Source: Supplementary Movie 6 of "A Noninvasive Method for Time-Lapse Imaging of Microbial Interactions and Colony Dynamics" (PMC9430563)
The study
The authors image living bacterial colonies by confocal microscopy from below, through the agar they grow on, without cutting or moving the sample, and process the large image stacks with an ImageJ macro (BacLive).

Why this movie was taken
It is an example of following cell subpopulations in one Bacillus subtilis (NCIB3610) biofilm on MSgg agar at 28°C. The strain carries two promoter reporters: PtasA-mCherry (red; TasA is involved in forming the extracellular matrix) and PmotA-YFP (yellow; MotA is needed for flagellar motor rotation). Both are drawn as 3D volumes in Imaris. Grey marks a region with cells expressing neither reporter. There is a single panel, a 3D view inside a box. Plates were incubated for 6 h before acquisition. The printed clock runs from 0 to about 23 h; the interval is not stated for this movie (30 min is typical in the paper). Scale bar 20 µm. Which side of the box faces the agar is not labelled.

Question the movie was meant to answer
Where and when are the two reporters seen in this region of the colony, and how does the colony's shape change over time?

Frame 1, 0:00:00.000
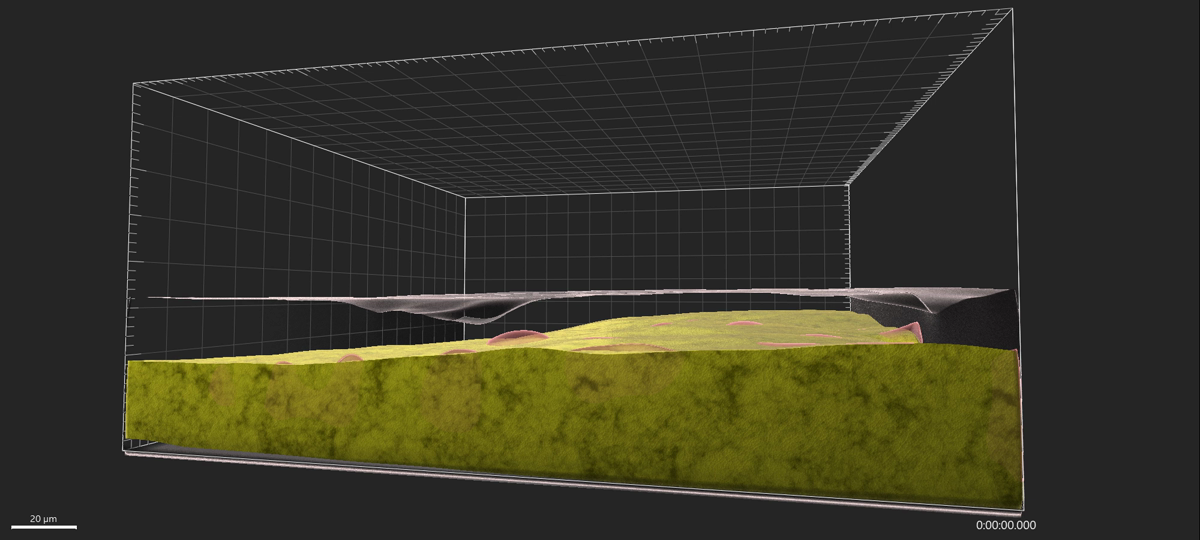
Every cell in this Bacillus subtilis biofilm carries the same genome, but its cells divide the work. In other work, motile cells use the sigma factor SigD to express flagellar and motor genes, including motA, while rising Spo0A~P triggers SinI to relieve SinR repression of the tapA-sipW-tasA operon, so cells make TasA fibres that help hold the community together. SinR and SlrR tend to keep these programmes apart in single cells, though some cells express neither and a few both (PMC6282208). The strain reports both, PmotA-YFP for the motility programme and PtasA-mCherry for the matrix programme, so the movie can ask where and when each appears as the colony changes shape. Because fluorescent proteins are stable, signal can outlast promoter activity.

After 6 h on the plate, this region is already a thick, continuous cell mass in which the motA reporter dominates, filling the cut face and forming a gently domed surface. The tasA reporter emerges only as small, scattered patches on that surface, with faint traces in the face, so matrix expression has begun locally or is mostly hidden inside the opaque rendering. Cells expressing neither reporter are drawn as a larger volume around the dome: its upper boundary looks like a thin, dimpled sheet, but a side wall and a floor join it below the motA mass. The gap between motA and the boundary is therefore probably filled with cells below threshold for both reporters.

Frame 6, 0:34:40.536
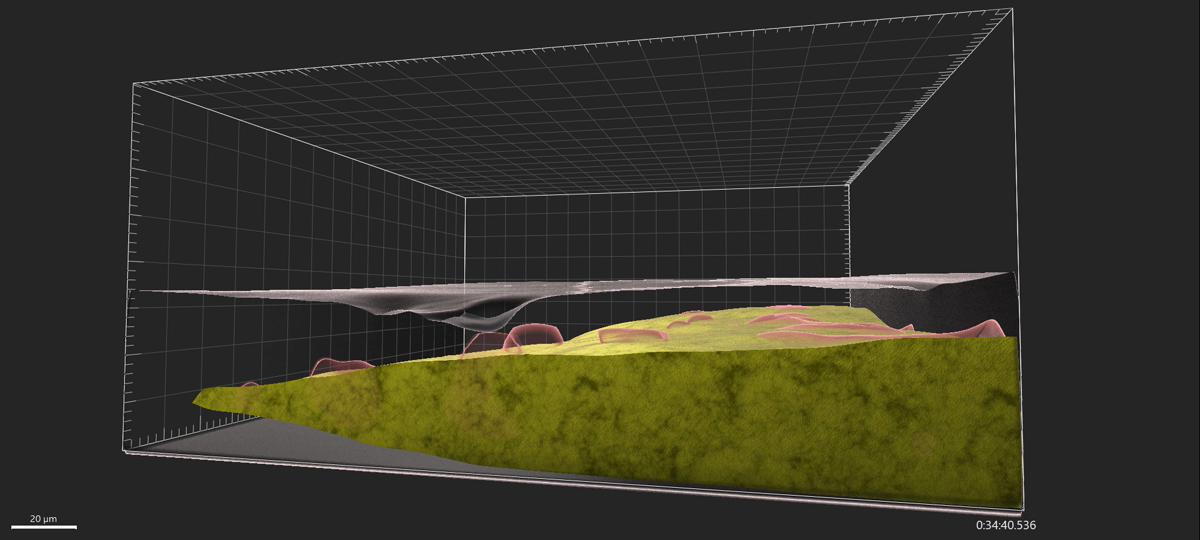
The motA-reporting population is drawing back at one side of the region while tasA-reporting clusters become more prominent, an early sign of the two programmes separating in space. The motA volume, which spanned the whole cut face, now tapers to a thin wedge, thinning from both its upper and lower surfaces, yet stays thick at the opposite side. The tasA patches now stand as small domes above it, several over faint tasA traces in the face. This supports tasA signal having been partly hidden inside the rendering, so the domes may reflect new expression, growth, or uncovering.

The view is unchanged until after about 21 minutes and then jumps, so this is probably one acquisition step, and the pace within it is unknown. Stable YFP is unlikely to vanish this quickly through promoter shut-off alone. More likely, dim cells fell below the rendering threshold through dilution by growth, or cells moved or the sample shifted. The neither-reporter sheet also changes shape, with a deeper dimple and a slight rise.

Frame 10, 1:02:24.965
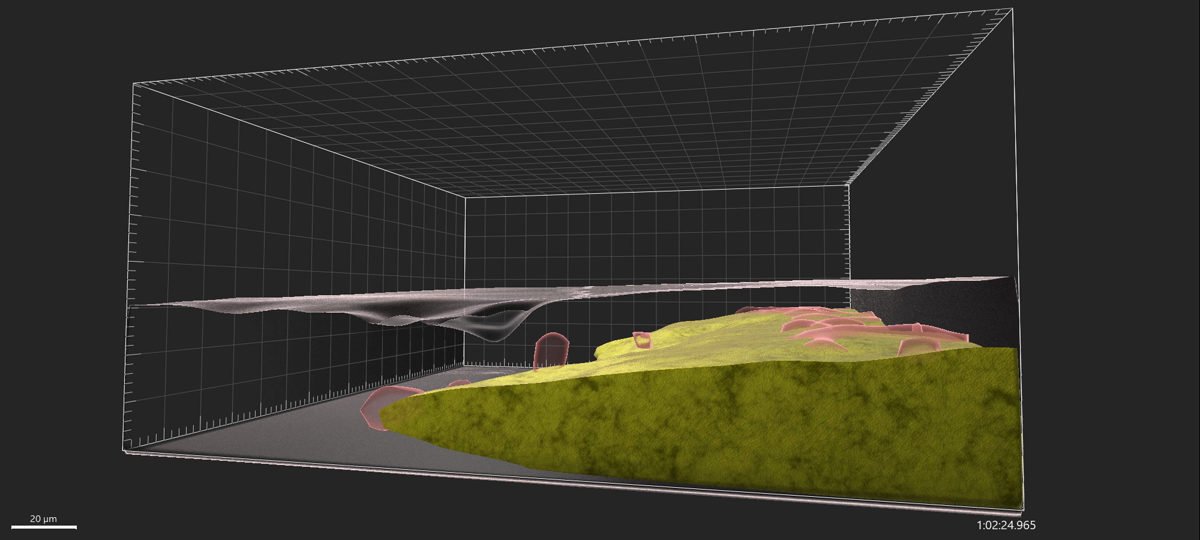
The motA-reporting population keeps withdrawing from the same side, its tip retreating by tens of micrometres while the opposite side stays thick. The view again holds still, then jumps after about 49 minutes, so this is probably the next acquisition. A second step in the same direction makes a random shift less likely, though steady drift, or dimming below the rendering threshold, remains possible.

A tasA cluster now caps the retreating tip, close to where a faint tasA trace lay inside the face. This favours uncovering of matrix-expressing cells already there over sudden new expression. Other tasA clusters are not simply growing: the neighbouring pair of domes gives way to one tall, narrow one, while patches crowd together on the crest.

The withdrawal exposes more of the floor of the neither-reporter volume. The space motA leaves therefore probably still holds cells, now below threshold for both programmes.

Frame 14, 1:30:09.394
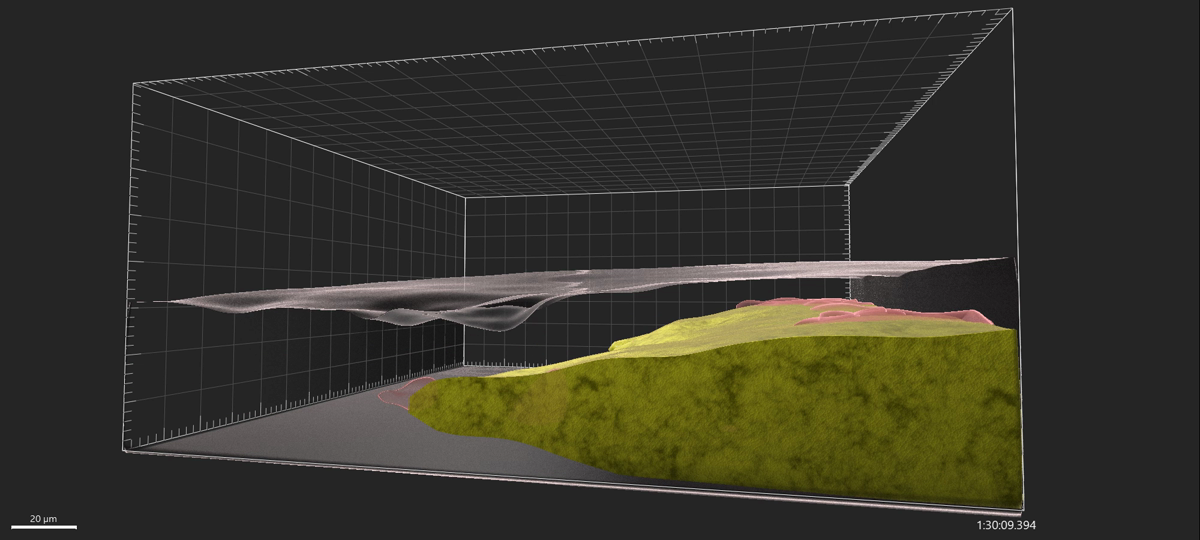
The motA-reporting population now rises on its thick side while its thin end keeps retreating, though more slowly and with a blunter tip. Growth could lift the surface, since dividing cells confined from the sides push upward. However, the neither-reporter sheet rises on the same side by a similar amount, and the underside of the wedge lifts too, so tilt or focus drift could explain much of this. The change again comes as one jump, after about 76 minutes, fitting acquisitions roughly half an hour apart.

The tasA-reporting cells are now more concentrated along the crest, where separate patches give way to a more continuous band. The isolated domes on the slope are gone, and the cap at the tip has shrunk. Stable mCherry should not vanish so quickly, so these small clusters were probably close to the rendering threshold, moved, or were covered by motA signal. Their loss weakens my reading of them as lasting expression sites; the crest is the more consistent one.

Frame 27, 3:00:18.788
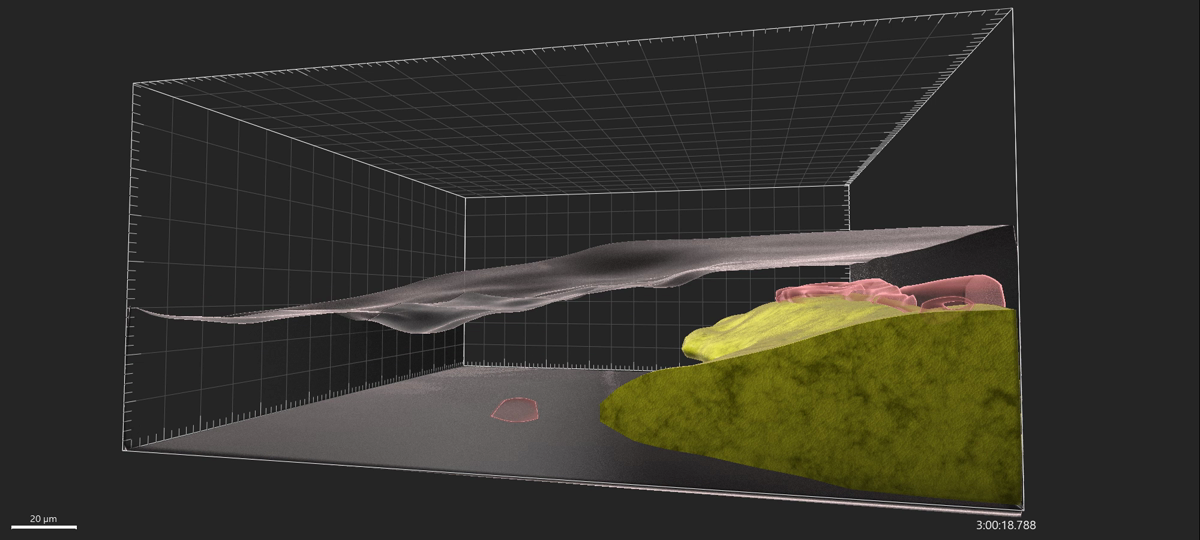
The motA-reporting population is contracting toward its thick side while tasA signal builds up on its crest. The motA tip retreats by tens of micrometres, mostly early in the interval, so the slowing I noted was only temporary. Over 90 minutes, growth could dilute stable YFP enough to push dim edge cells below the rendering threshold once motA transcription falls, though displacement or sample drift could contribute.

On the crest, low tasA patches become taller, joined ridges, which could mean matrix expression spreading or strengthening there. However, the authors' companion view of what appears to be the same run (Supplementary Movie 5) draws no tasA volume above motA, so these crest bodies depend on rendering choices and are weaker evidence for matrix producers than they look. The neither-reporter sheet rises above this thick side but sinks slightly at the opposite end. That rules out uniform upward drift and fits local thickening, although tilt remains possible.

The old tasA cap at the tip is gone, but a separate small patch appears by about 2:33 in the space vacated by motA, low down near the cut face, and enlarges by 3:00. The companion view draws this patch too, so it is better supported than the crest bodies. It may be new expression, or a cluster moving into the imaged volume.

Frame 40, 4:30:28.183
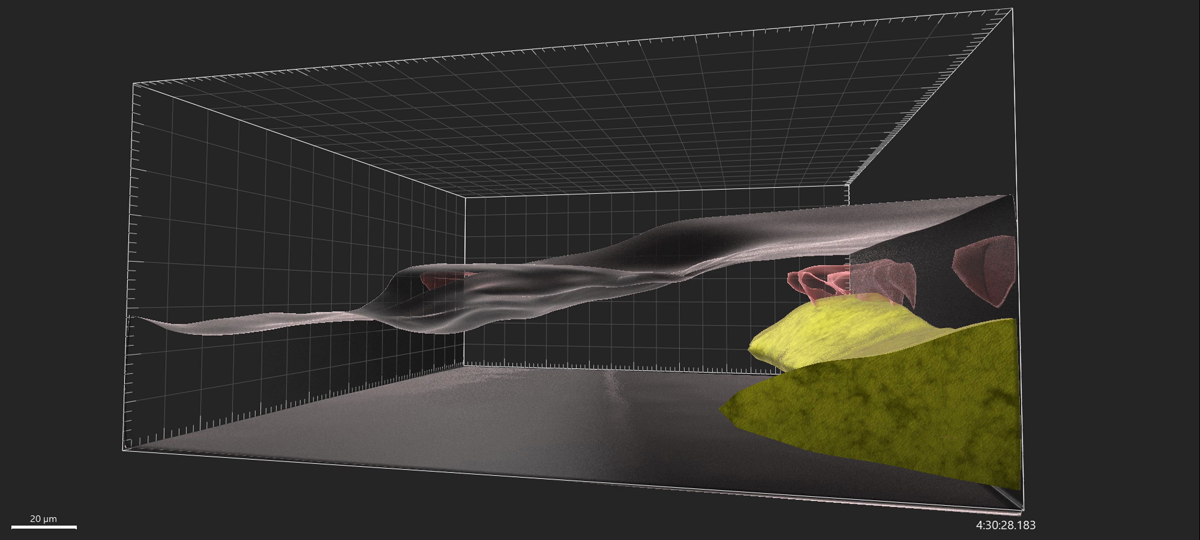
The colony appears to be thickening above the motA-reporting population while that population shrinks. The neither-reporter boundary rises over the thick side, yet the motA surface below sinks slightly and its underside lifts. Simple tilt or focus drift would not produce these opposing movements, so drift now explains less than I suggested earlier. The motA tip retreats in three steps, consistent with progressive dilution of YFP, though displacement is still possible.

The tasA signal above motA now occupies part of the widening layer between motA and the boundary. The joined ridges break into fewer, taller bodies, and one stands clear of motA, perhaps carried upward by growth. The low patch near the cut face is gone by about 3:35, weakening its reading as a lasting expression site.

At that same step the boundary over the vacated region swells into a local bulge. A tasA cluster shows inside it faintly by about 4:03 and more clearly by 4:30. The companion view from what appears to be the opposite side shows a tasA layer entering that far corner at 3:35 and spanning about a third of the far edge by 4:30, so the bulge hides most of it here. Matrix expression and swelling thus become detectable within one acquisition, about half an hour, of each other. In other B. subtilis colonies, wrinkling and vertical buckling depend on the matrix (PMC13343845); this could be an early fold, but which came first is not resolved.

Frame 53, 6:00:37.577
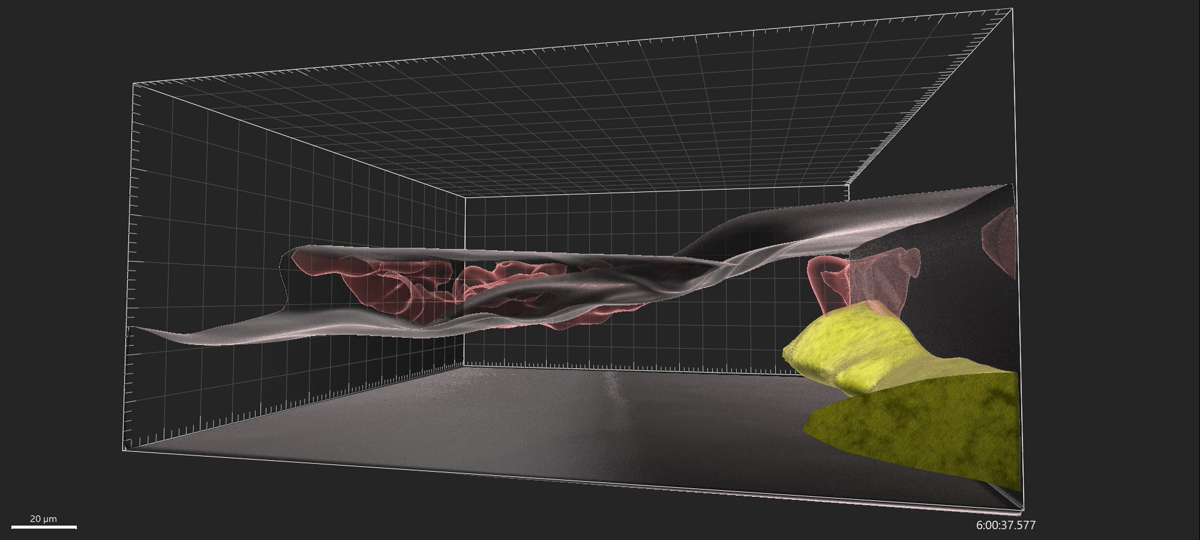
The tasA-reporting population now expands most in the raised part of the colony, far from motA, rather than on the motA crest. The small cluster under the bulge becomes several lobes by about 5:05, then a branching network just below the neither-reporter boundary, with its largest visible gain by 6:00. Part of that gain is unveiling as the shelf extends: the companion view shows the tasA layer widening steadily across the far edge, from about a third at 4:30 to about two thirds at 6:00. Spread this fast probably combines many cells crossing the detection threshold, as mCherry accumulates and matures, with growth or movement into the volume.

The bulge grows outward into a broad, steep-sided shelf while the boundary beside it stays low. This strengthens the case for local folding or thickening, with matrix perhaps helping the cell layer hold its shape, but tasA expression and deformation rise together, so cause remains open.

The motA-reporting population keeps retreating stepwise, and its upper surface sinks at the cut face. Above it, tasA bodies merge into a taller, more compact one; another moves up and partly out of the volume, suggesting displacement as well as changing signal.

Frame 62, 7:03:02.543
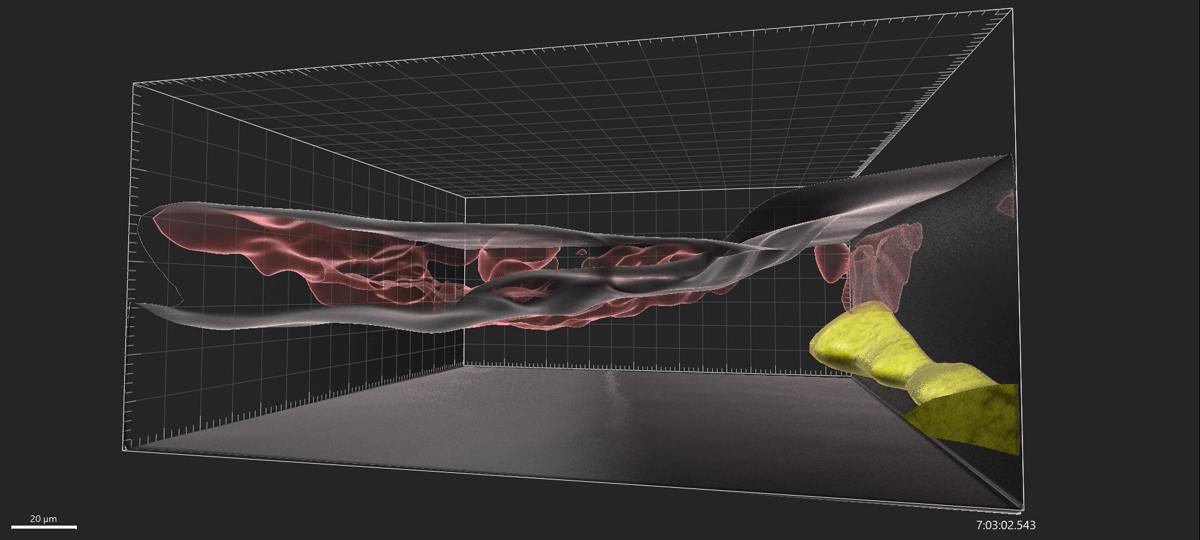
The raised part of the colony keeps widening, and the tasA-reporting population spreads with it. In two steps, by about 6:42 and again by 7:03, the neither-reporter shelf extends outward by tens of micrometres and also rises, while the low boundary beside it changes much less. The tasA network reaches close to the advancing edge each time and thickens into fused lobes. Growth and matrix-bound cells pushing outward could drive this, with further cells crossing the mCherry threshold. Because both advance together, the order of cause remains unresolved.

The motA-reporting population loses ground slowly, then sharply in the second step: its cut face thins from above and below, and a neck forms between two lobes, while its crest holds its height. This uneven loss fits regional differences in YFP dilution better than simple sample drift; across a shallow brightness gradient, a small drop can shift the rendered edge far.

Above motA, one tasA lobe shrinks and separates, while its neighbour persists. The patch at the cut edge dwindles too, so its earlier apparent displacement may partly have been signal loss.

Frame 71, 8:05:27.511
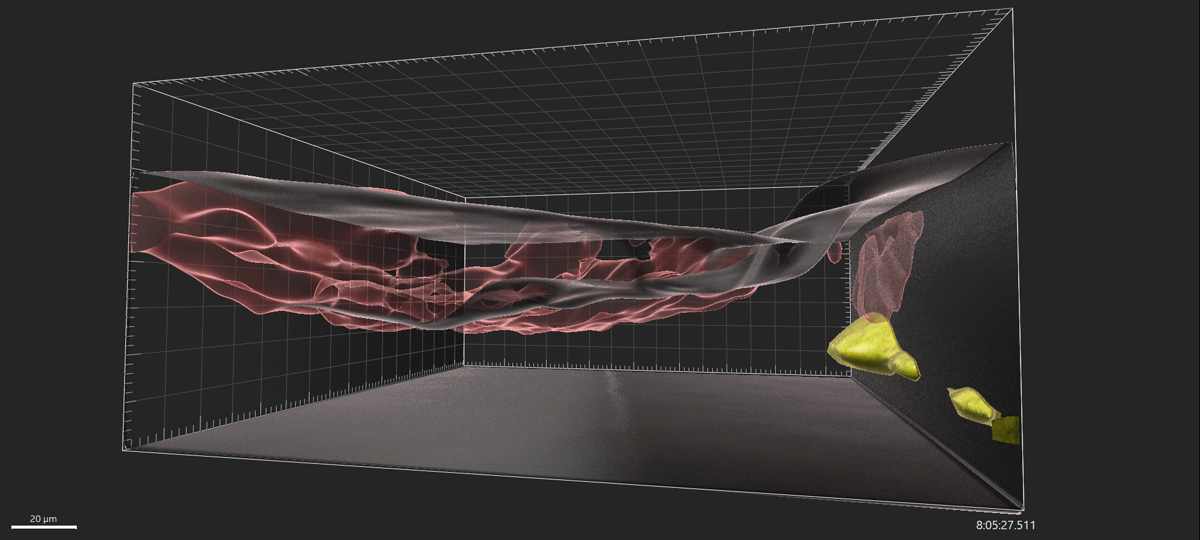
The motA-reporting population breaks into isolated pockets, while tasA-reporting cells fill much of the raised part of the colony. By about 7:37 the neck between the motA lobes thins, and by 8:05 it parts, leaving a larger pocket under the tall tasA body, a smaller one nearer the cut face and a sliver at the face itself. A break at the thinnest point fits YFP dilution below threshold better than bulk displacement. These cells need not all be switching to matrix: no tasA signal appears in the gap.

In the same two steps, the tasA network reaches the edge of the imaged volume and deepens into a nearly continuous mass, so further spread will be undercounted. The boundary above rises most at this outer end, while the lower boundary recedes there, consistent with growth or folding carrying the shelf outward. Near motA, though, the detached tasA lobe shrinks and the cut-edge patch vanishes, so tasA gain is regional.

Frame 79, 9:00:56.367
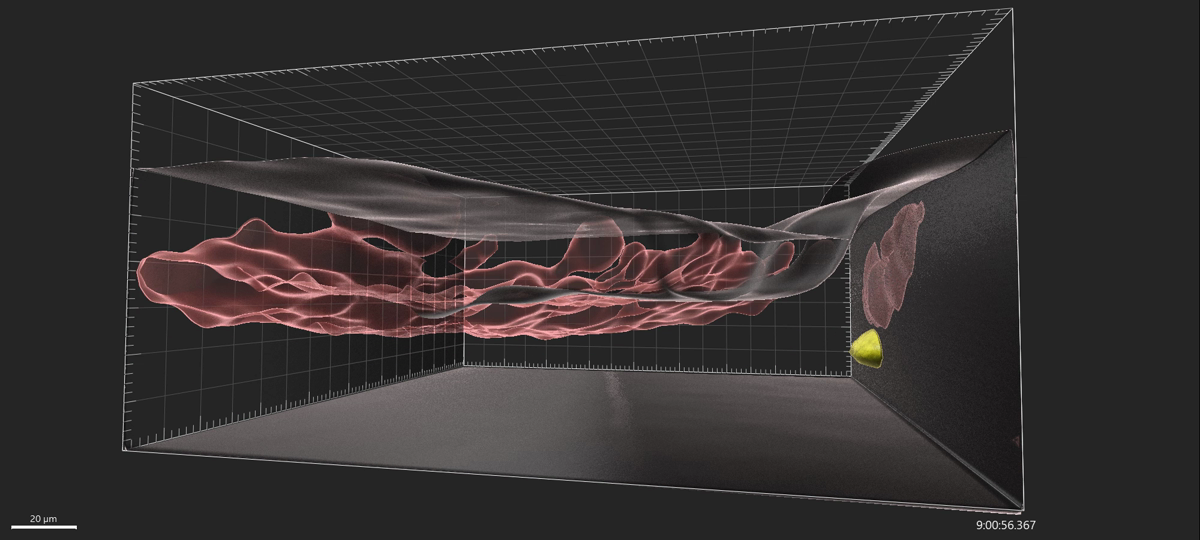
The motA-reporting population is now almost gone, and the tasA-reporting layer is parting from the colony boundary above it. By about 8:33 the small motA pocket and the sliver at the cut face vanish and the larger pocket shrinks. By 9:00 only a small remnant remains under the tall tasA body. Losing the smallest pockets first fits continued YFP dilution below threshold, with motA transcription probably low; dim motA cells may persist.

At the outer end, the tasA volume sinks in both steps, upper and lower surfaces together, while much of the boundary holds or rises, so drift or tilt cannot explain both. Gaps also open in the network's upper part. Cells between may express little tasA, or their mCherry may be dimmed by imaging deeper through a thickening colony. This weakens my view of tasA and the shelf advancing together: the boundary can rise without local tasA gain.

Near the motA remnant, the detached tasA lobe disappears and the tall body narrows and becomes notched.

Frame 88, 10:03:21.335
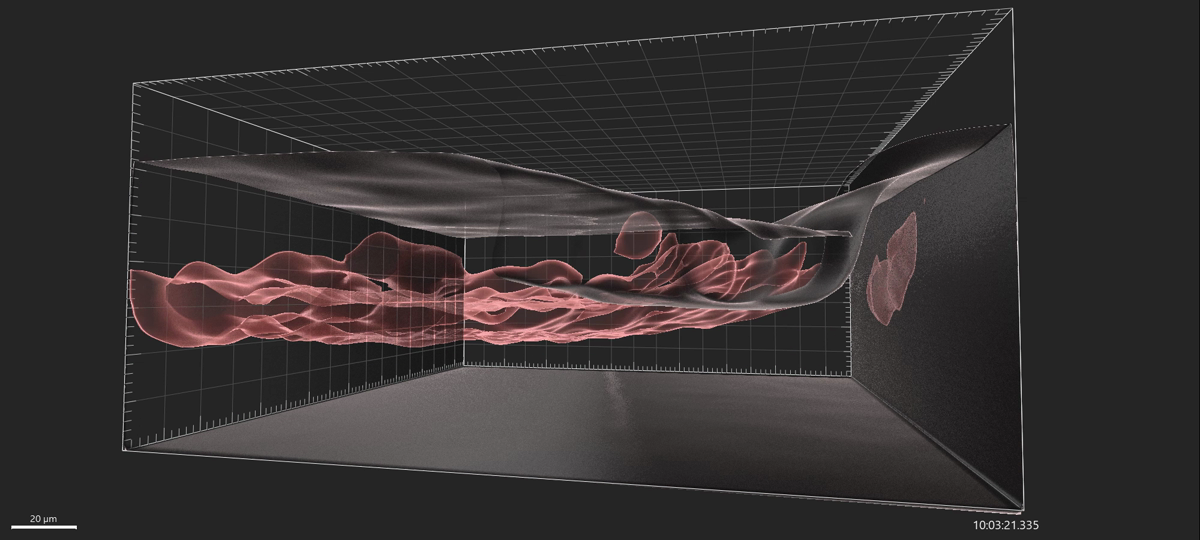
The motility programme has now dropped out of view: the motA-reporting remnant shrinks by about 9:42 and is gone by 10:03, roughly 16 h after plating. This completes the stepwise loss expected from YFP dilution with little new motA transcription, though dim cells may remain. No tasA signal replaces it there, so these cells need not have become matrix producers.

The tasA-reporting population continues to settle into a lower layer at the outer end, again extending to the edge of the imaged volume, while the boundary above rises slightly. The strand that nearly bridged them disappears and one lobe is left isolated, widening the tasA-poor gap. Cells there may have lowered tasA expression and diluted their mCherry, or tasA cells may have been displaced downward; depth-related dimming could contribute, but would not by itself lower the layer's underside.

The tall tasA body near the former motA pocket narrows further, while the low boundary recedes again, consistent with continued folding or growth.

